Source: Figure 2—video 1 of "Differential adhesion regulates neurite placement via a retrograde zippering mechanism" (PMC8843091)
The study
The authors film living C. elegans embryos to learn how the neurite of the AIB interneurons takes up its position in the nerve ring, the layered bundle of neurites in the head.

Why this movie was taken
It documents the labelling method. Two embryos are shown side by side as diSPIM (dual-view light-sheet) maximum intensity projections. Cyan in both is membrane-tethered GFP (PH:GFP) driven by the unc-42 promoter, which is active in sublateral neurons, AIB and ASH. Left: no ZIF-1/ZF1 degradation. Right: the GFP carries a ZF1 tag, and ZIF-1, expressed from the lim-4 promoter in sublateral neurons, is meant to trigger its degradation in those cells. The printed clock runs from 380 to 465 min, presumably after fertilization, in 18 frames (about 5 min apart if evenly spaced). In the authors' imaging conditions embryos start twitching at about 430 min. Scale bar 10 µm.

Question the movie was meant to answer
How does the pattern of labelled cells and neurites compare between embryos with and without the degradation system, over this period?

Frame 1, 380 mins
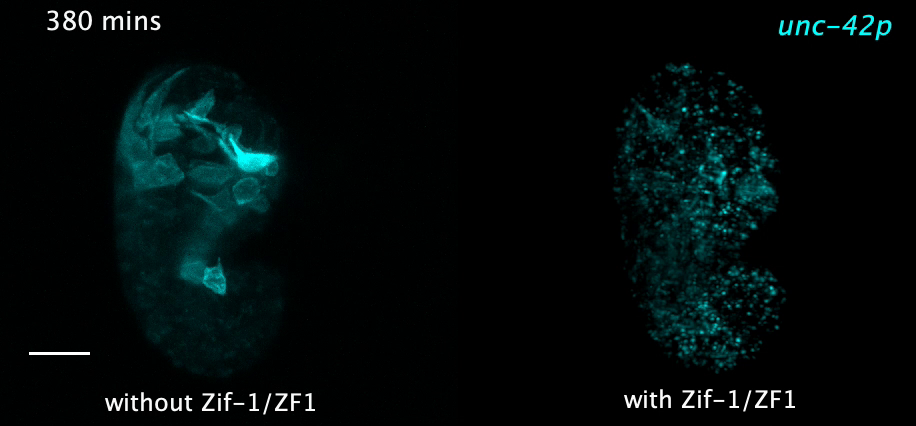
The nerve ring is the worm's main neuropil, where neurites from head neurons settle into ordered layers. AIB's neurite occupies a defined place there, but the unc-42 promoter also drives PH:GFP in sublateral neurons and ASH, whose membranes can hide it. The degradation system should remove that overlap. From other work, ZIF-1 recruits ZF1-tagged proteins to a CUL-2 ubiquitin ligase, which sends them to the proteasome. With ZIF-1 driven by the lim-4 promoter, sublateral neurons should lose the tagged GFP while AIB and ASH keep it.

Both embryos are already folded, with a ventral indentation, and are about 50 min short of twitching. Without degradation, many head neurons have the promoter on: PH:GFP outlines separate cell bodies, and one very bright cell near the ventral surface extends processes across the head. Two labelled cells also lie farther back, near the fold. With the system, only faint patches and short segments of membrane emerge in the head among puncta that reach into the tail. Those puncta are probably autofluorescent granules or background, made conspicuous by weak reporter signal. Degradation may contribute to that weakness, but late or low reporter expression could as well, so selectivity cannot be judged yet.

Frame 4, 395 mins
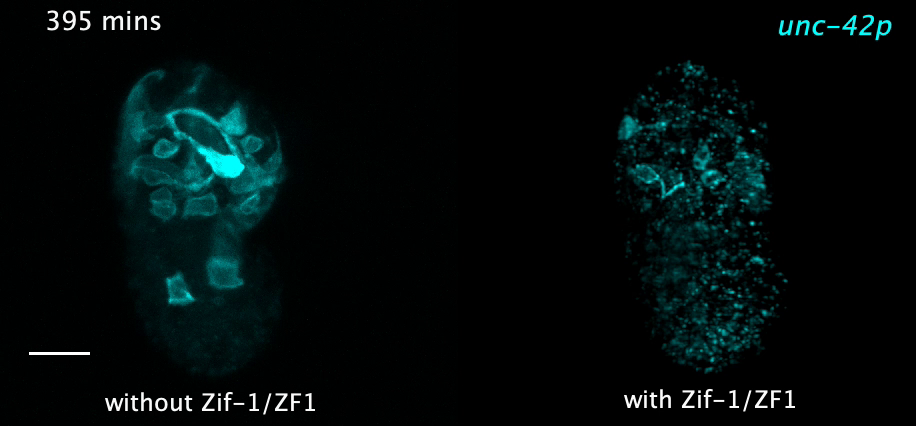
The unlabelled core of the head, probably the developing pharynx, turns out to be encircled by neurites in the embryo without degradation. The processes of the very bright cell or cells, a nearly straight band through 390 min, appear at 395 min as an open loop. The ring probably did not form in those five minutes: the two posterior cells separate and the ventral fold flattens in the same step, so the embryo has most likely rolled inside its eggshell, showing an existing bundle more face-on. The earlier "processes across the head" were thus probably this ring seen nearly edge-on.

With ZIF-1/ZF1, a few head cells now stand out more clearly from the puncta. One sends out a short V-shaped neurite, and a cell farther forward at the side of the head has shown a thin, straighter process since 390 min. Reporter is therefore accumulating in some neurons, as expected if these escape degradation. No comparably bright loop is visible, which fits loss of sublateral GFP. Weaker expression or viewing angle could also explain it, since this embryo's ventral fold is becoming shallower too. The labelled cells cannot yet be named.

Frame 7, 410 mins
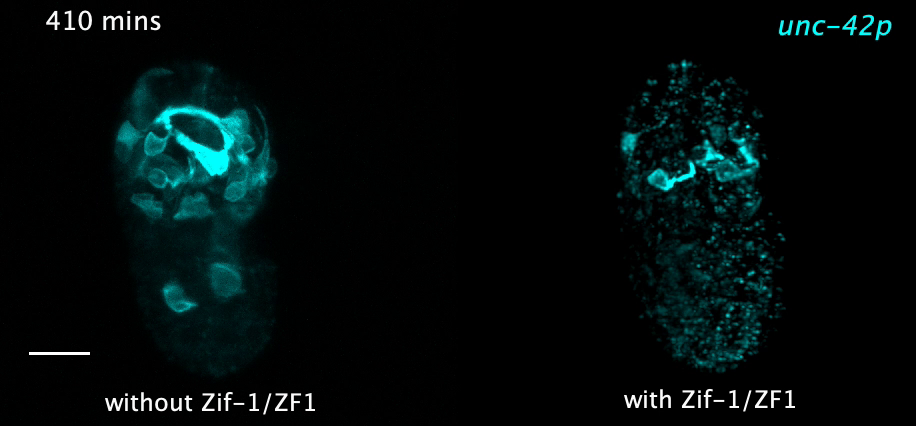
With ZIF-1/ZF1, a small set of head neurons is building up PH:GFP and showing its neurites. The cell with the V-shaped neurite brightens steadily, its process now a strong kinked line toward the midline, while membrane across the head, faint at 395 min, becomes bright cell outlines and angular processes. By 405 min the two groups seem almost joined, but a gap at 410 min makes contact doubtful in projection. Bright lengths may combine growth with reporter filling existing neurites. AIB is a plausible candidate, but these cells cannot be named by shape alone.

Without degradation, the ring persists as a loop and its bundle thickens and brightens, probably from reporter accumulation plus possible added neurites, though near-saturation exaggerates its width. Just behind it, a dimmer neuron sends a thin kinked process toward the midline, which then turns forward for about 3 µm beside the bundle. Its shape matches the kinked neuron of the other embryo, so it may be the same cell type, here beside a ring that is already well labelled.

Weak expression alone now explains the missing loop less well: bright neurons coexist with its absence, favouring selective degradation, although viewing angle still matters.

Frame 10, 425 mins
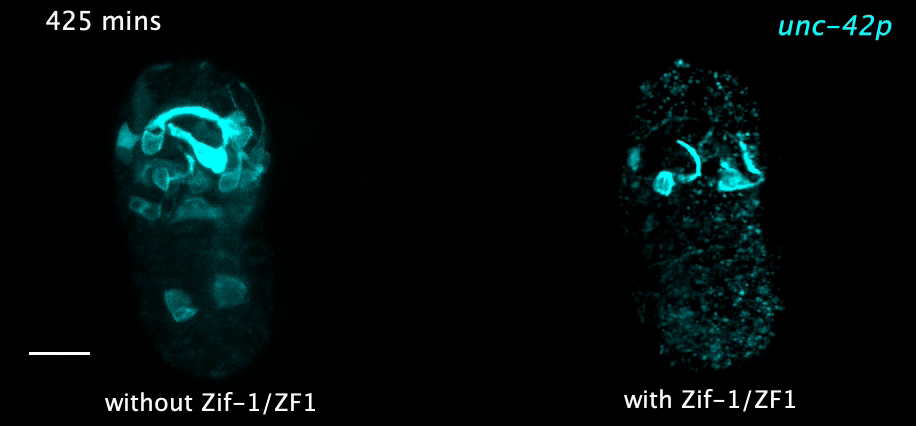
With ZIF-1/ZF1, neurites are now individually traceable, and at least one is probably growing. The near-midline cell's process runs from the cell body to a bend, and the arm beyond it lengthens from about 2 µm at 410 min to a smooth arc of 6-7 µm, mostly after 415 min. The stretch before the bend keeps about the same length, favouring growth at the tip, although reporter filling or rotation could contribute. On the other side, a brightening cell body sends a process to a sharp turn and then forward, with a thin, faint continuation. The two could be a left-right pair such as AIB, but shape does not prove it.

Membranes between them fade, and the lateral cell farther forward now shows only a faint process arching over the head, through delayed degradation or a shift in view. The earlier near-joining was probably overlap in projection, since both arms turn forward with a gap remaining.

Without degradation, the ring stays bright and its packed neurites cannot be traced singly. Outside the bundle, though, the dimmer neuron's bent process can be followed, its forward arm still only about 3 µm. What differs between the embryos is therefore mainly the thick bundle, which further supports selective clearing of tagged GFP.

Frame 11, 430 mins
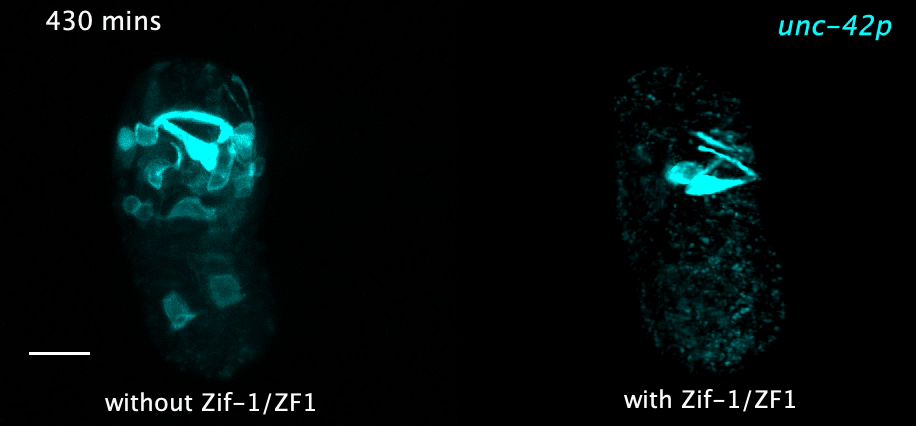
The embryo with ZIF-1/ZF1 has most likely rolled inside its eggshell, perhaps helped by the first muscle contractions expected about now. Its two bright cell bodies, about 10 µm or more apart at 425 min, now overlap, and their neurites are rearranged in the same step, too much at once for neuronal migration. In this more lateral view, one cell body tapers into a process that turns sharply, then runs across the head almost parallel to a second labelled neurite. These matching paths strengthen the case for a left-right pair, probably AIB. The arm beyond the turn looks longer, about 10 µm, but the changed projection means growth cannot be measured. The cell bodies also brighten, partly from overlap and probably from continued reporter accumulation.

No thick bundle appears from this new angle either, so viewing direction now explains its absence less well and selective clearance better. Without degradation, the packed ring persists, only slightly tilted.

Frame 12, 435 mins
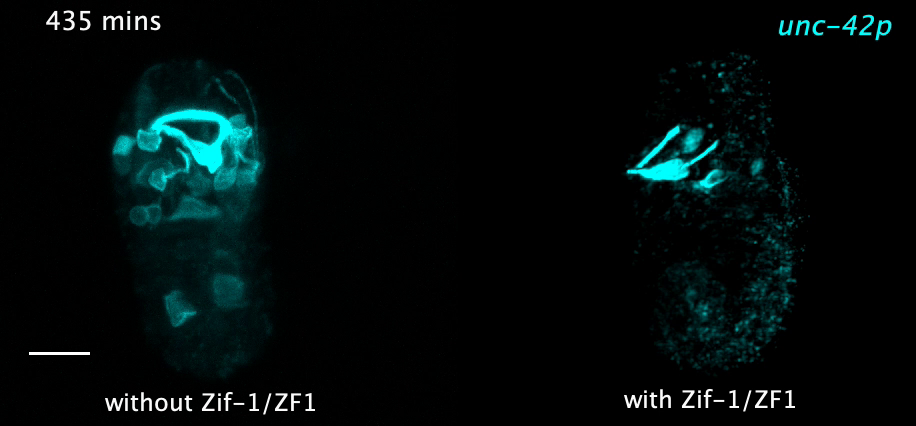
The embryo with ZIF-1/ZF1 has most likely rolled again. The sharp turn of its bright neuron's process now points to the opposite side of the head, nearly a mirror image of the 430 min view, while the background puncta redistribute with the body. Such whole-body reorientation fits early muscle twitching, though no contraction is resolved. The arm beyond the turn remains about 10 µm long, so the process seems to keep its shape, with no clear growth. A second, roughly parallel neurite emerges beside the saturated cell body, still fitting a left-right pair, probably AIB. A dimmer neuron with a labelled rim is also exposed. It could be ASH, the other AIB or an incompletely cleared sublateral cell.

Even from this opposite side no thick bundle appears, further favouring selective clearance.

Without degradation, the crowded ring barely changes. Fine processes running forward toward the nose are easier to trace and are probably sensory dendrites, perhaps from ASH.

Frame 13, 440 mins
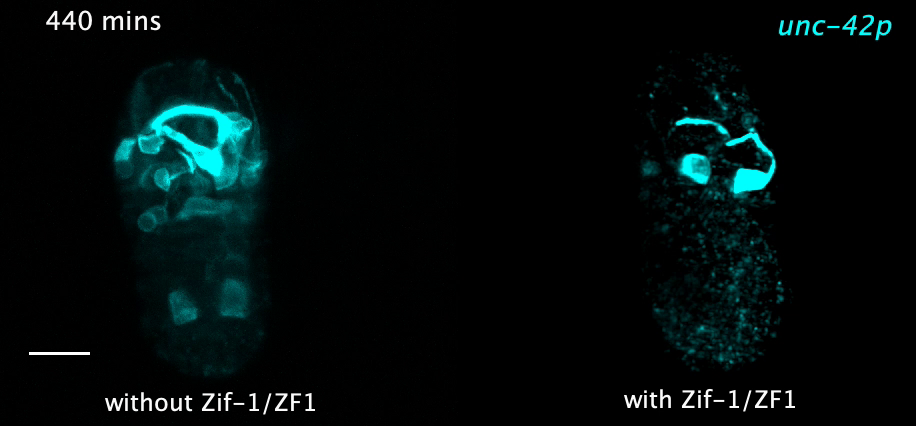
The embryo with ZIF-1/ZF1 has most likely rolled again, separating two strongly labelled neurons that probably overlapped at 435 min. Their cell bodies now lie about 9 µm apart on either side of the head. One sends a process forward along the head's edge that bends sharply inward. On the other side, a smooth neurite of similar calibre arches toward it, though its link to the second cell body is too faint to trace. The inner ends nearly meet in projection, but the arched neurite's inner end could be its base rather than its growing tip, so this is no sign that two tips are meeting. Two similar neurons with similar neurites still fit the AIB pair. Such an abrupt rearrangement cannot be read as growth. The second cell body keeps a dimmer interior within a bright rim, as membrane-tethered GFP should.

The rest of the head is nearly dark, again favouring selective clearance. Without degradation, the packed ring opens slightly and the posterior cells shift, probably through a small roll.

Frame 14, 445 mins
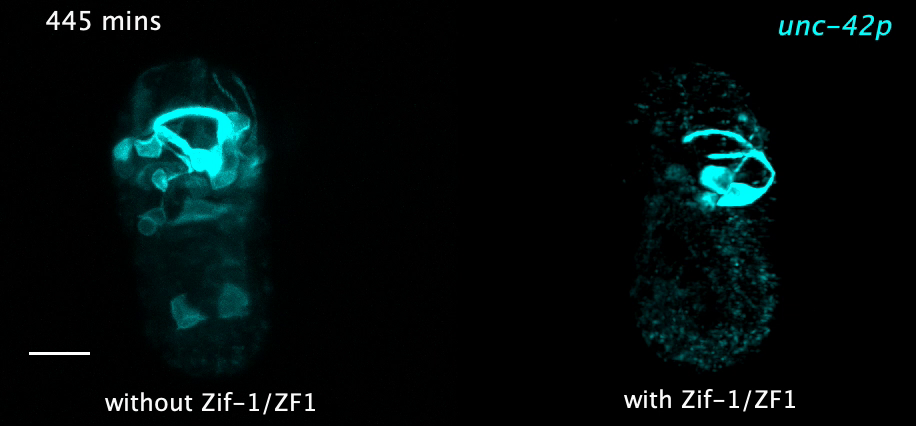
The embryo with ZIF-1/ZF1 has most likely rolled again, as expected once twitching begins. Its two bright cell bodies, about 9 µm apart at 440 min, now partly overlap. The rounder cell shows a thin process rising to where the two neurites converge, so the missing link from its cell body is probably now visible. Beyond this point, two separate arms run across the head, one arched and one nearly straight, matching two similar neurons and further supporting the AIB pair. Their free ends point the same way, away from the convergence. Which arm belongs to which cell is unresolved in projection. Both arms look longer, but the new angle could account for that. A dimmer cell beside the pair could be ASH or an incompletely cleared sublateral neuron.

Without degradation, the packed ring barely changes, but the bent neurite of the dimmer neuron behind it probably grows: its forward arm, about 4.5 µm at 435-440 min, now runs about 7 µm alongside the bundle as a separate thin line. This embryo hardly turned in that interval, so rotation explains the gain less well than in the other, though a neighbour's process or reporter filling could contribute.

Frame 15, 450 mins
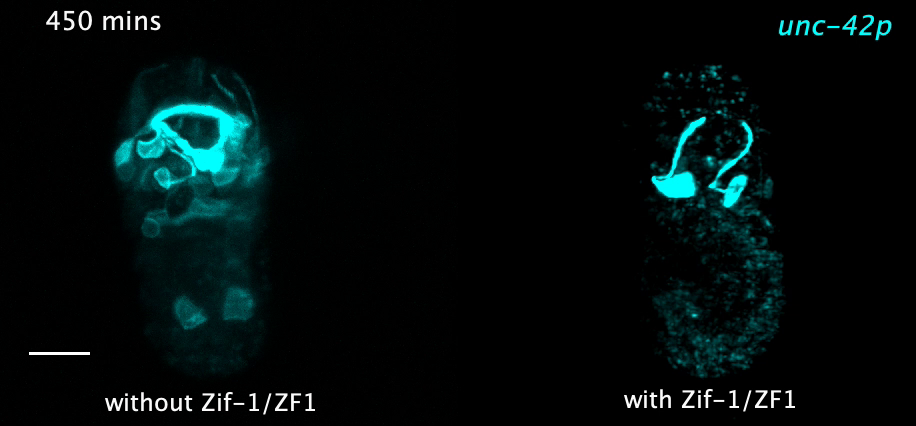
The embryo with ZIF-1/ZF1 has most likely rolled again, and each of its two bright neurons can now be followed separately. Their cell bodies lie about 9 µm apart on opposite sides of the head. Each sends a process to a sharp turn and then forward as a single neurite: a thin link joins one cell body to its turn, while the other neuron's turn lies against its tapered cell body. This resolves which arm belongs to which cell and gives the strongest support yet for a left-right pair, probably AIB.

The arms measure roughly 11-13 µm and curve toward each other, leaving about 6 µm between their visible ends. Projection can only shorten a gap, so the tips really are at least that far apart. They may be approaching the dorsal midline from both sides, as known for AIB, but the new angle prevents any measurement of growth.

Few other head cells carry appreciable signal; one faint lateral cell remains unidentified. Without degradation, the packed ring persists. One neuron behind it can also be followed, from cell body to turn to a forward arm of about 7 µm beside the bundle, before it reaches other labelled processes. Its shape suggests an AIB there too. What clearing adds is a view of both partners along their whole course.

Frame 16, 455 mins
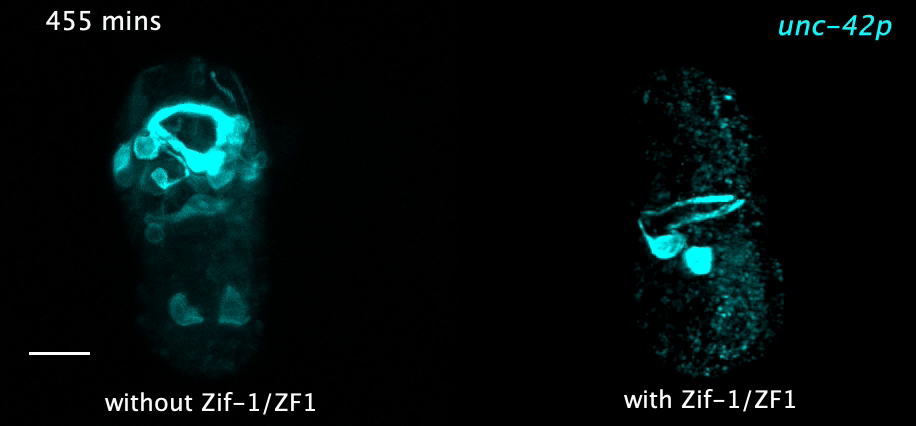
The embryo with ZIF-1/ZF1 has most likely rolled again into a more lateral view, and has probably also flexed or slid inside its eggshell: both bright neurons lie about 10 µm farther back, too far for neuronal migration in five minutes. Their two arms, which faced each other across the head at 450 min, now run almost parallel and end within about 2 µm of each other in projection. The authors' rotated 3D view of the same embryo at this time (Figure 2—video 7) shows that depth hides part of the gap: the tips face each other about 2.5-3 µm apart and have not met. Since they were at least 6 µm apart at 450 min, both neurites have probably been advancing toward each other, closing 3 µm or more in about five minutes.

One neuron's thin process rises to a sharp turn and lines up with the longer arm; the other arm's link, hidden here, appears on rotation. Two mirror-image neurons further support the AIB pair. The arms now measure about 13-15 µm in this view.

No thick bundle appears from this side either. Without degradation, the crowded ring barely changes while the posterior cells shift and change outline slightly, so selective clearing remains the best explanation for the difference.

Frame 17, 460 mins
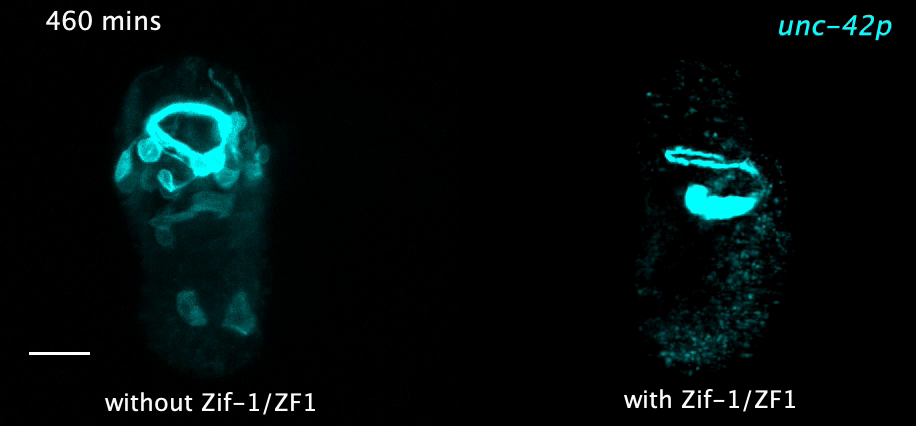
The embryo with ZIF-1/ZF1 has most likely rolled again, into nearly a mirror image of the 455 min view. The neurons' turn now lies at the opposite edge of the head, and both cell bodies, overlapping and saturated, sit about 7 µm farther forward, which fits twitching or sliding in the eggshell rather than migration.

The two arms still run almost parallel, about 1.5 µm apart, and their far ends now join in projection as a hairpin. From other work, the left and right AIB neurites meet at the dorsal midline, so this could be that meeting. A gap in depth would be hidden in such a lateral view, though, so contact remains a guess. A faint process still links the cell bodies to the turn. The longer arm measures about 13 µm, giving no evidence of further growth.

Without degradation, the packed ring persists and the posterior cells shift slightly. The embryo with ZIF-1/ZF1 again shows no thick bundle, consistent with sustained selective clearing.

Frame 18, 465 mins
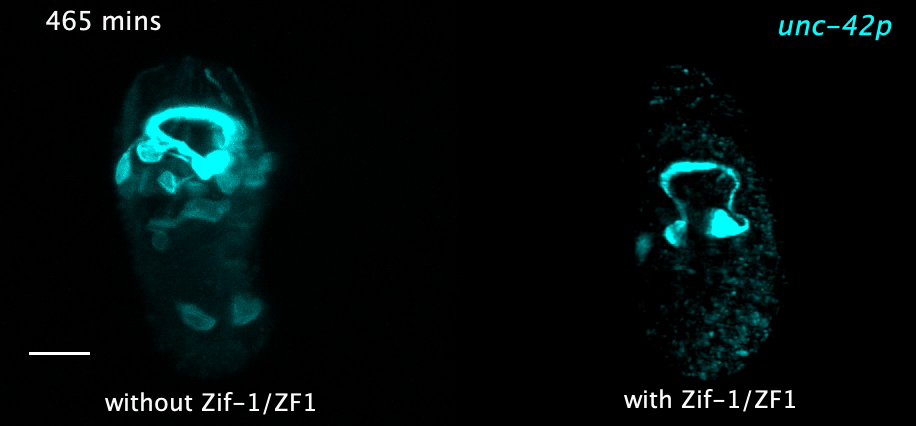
The embryo with ZIF-1/ZF1 has most likely rolled back to a more face-on view, showing its two bright neurons joined by a continuous arch across the head. Their cell bodies lie about 8-9 µm apart on opposite sides, and each sends a thin process forward into the arch; one hooks sharply beside its cell body first. The tips were at least 6 µm apart at 450 min and still about 2.5-3 µm apart in the authors' 3D view of 455 min (Figure 2—video 7). The closed gap therefore suggests that both neurites grew to meet near the dorsal midline, as known for AIB, and strengthens the meeting suggested at 460 min. The brighter, thicker crest may be the two neurites overlapping, though projection cannot prove contact or resolve their layer positions.

A dim lateral cell, perhaps ASH or incompletely cleared, is exposed again. Without degradation, the ring persists as a crowded bundle, only slightly tilted. The AIB-like neuron behind it still shows its first stretch and part of its forward arm, but the bundle hides where that neurite goes next. Across repeated viewing angles, selective clearing of sublateral GFP remains the best explanation for the simpler pattern.

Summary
The unc-42 promoter drives membrane-tethered GFP in several head neurons whose neurites enter the nerve ring. From other work, ZIF-1 sends ZF1-tagged protein to the proteasome, so lim-4-driven ZIF-1 should clear sublateral neurons.

Without degradation, many cell bodies and a bright bundle were labelled at 380 min. Seen more face-on from 395 min, the bundle encircled the head's unlabelled core, then brightened and stayed crowded to 465 min. One dimmer, AIB-like neuron behind it sent out a bent neurite whose forward arm lengthened from about 3 µm (405-425 min) to about 7 µm (445-450 min) beside the bundle.

With degradation, the head was nearly dark at 380 min, then a few neurons accumulated reporter. By 425 min, two had traceable neurites, at least one probably lengthening. From 430 min the embryo rolled repeatedly, fitting early twitching. At 450 min, each neuron sent a neurite to a sharp turn and then forward, with about 6 µm between the ends. At 455 min the authors' 3D view leaves about 2.5-3 µm. By 465 min a continuous arch joined them. They are probably the left-right AIB pair meeting near the dorsal midline, though projection cannot prove contact.

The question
The movie answers the labelling comparison clearly, and the mechanism partly. Without degradation, many head cells and a thick ring bundle remain labelled throughout (425, 440 and 465 min); one AIB-like neurite can be followed beside the bundle but its farther course is hidden. With ZIF-1/ZF1, two bright neurons and their neurites dominate, traceable individually at 425 and 450 min and as an arch at 465 min. The 380 min frame is uninformative because reporter is weak. Bright neurons without a thick bundle, across repeated viewing angles, favour selective clearance. But there is one embryo per condition, no marker names the cells or shows ZIF-1, and expression may differ between embryos. The two may also be out of step: only one rolls strongly after 430 min, and elsewhere twitching onset varied by about 19 min (SD) among embryos before temporal alignment (PMC5874040).

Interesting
1. The gap between the two tips falls from at least 6 µm at 450 min to about 2.5-3 µm at 455 min and closes in projection by 460-465 min, suggesting near-synchronous growth to a midline meeting at a combined 0.6 µm/min or more. Moderate confidence, because only 455 min was checked in 3D. Test: untwist the volumes computationally, measure both tips in 3D, and ablate one neuron to see whether the other stops on time.

2. ASH should keep its GFP, yet only dim, unnamed cells appear beside the bright pair, and the forward, dendrite-like processes of the other embryo are not evident. Reported lim-4 neurons are AWB, SMB, SAA, RID, RIV and RMD, not ASH (PMC4549117), so ASH may express weakly here, or the ZIF-1 transgene may act more widely. The two posterior cells are also missing. The difference is fairly certain, its cause is not. Test: add ASH and lim-4 markers, and image tagged GFP without ZIF-1.

3. A ring bundle exists by 395 min, probably by 380, before the AIB-like arms lengthen. The embryo without degradation shows this order by itself: its AIB-like arm is about 3 µm long beside an already bright ring and lengthens later. Elsewhere, sublateral neurons are early pioneers of the ring (PMC5874040), so AIB may follow them. Low to moderate confidence, because late reporter filling could mimic late growth. Test: two-colour imaging in one embryo, then ablating sublateral neurons.

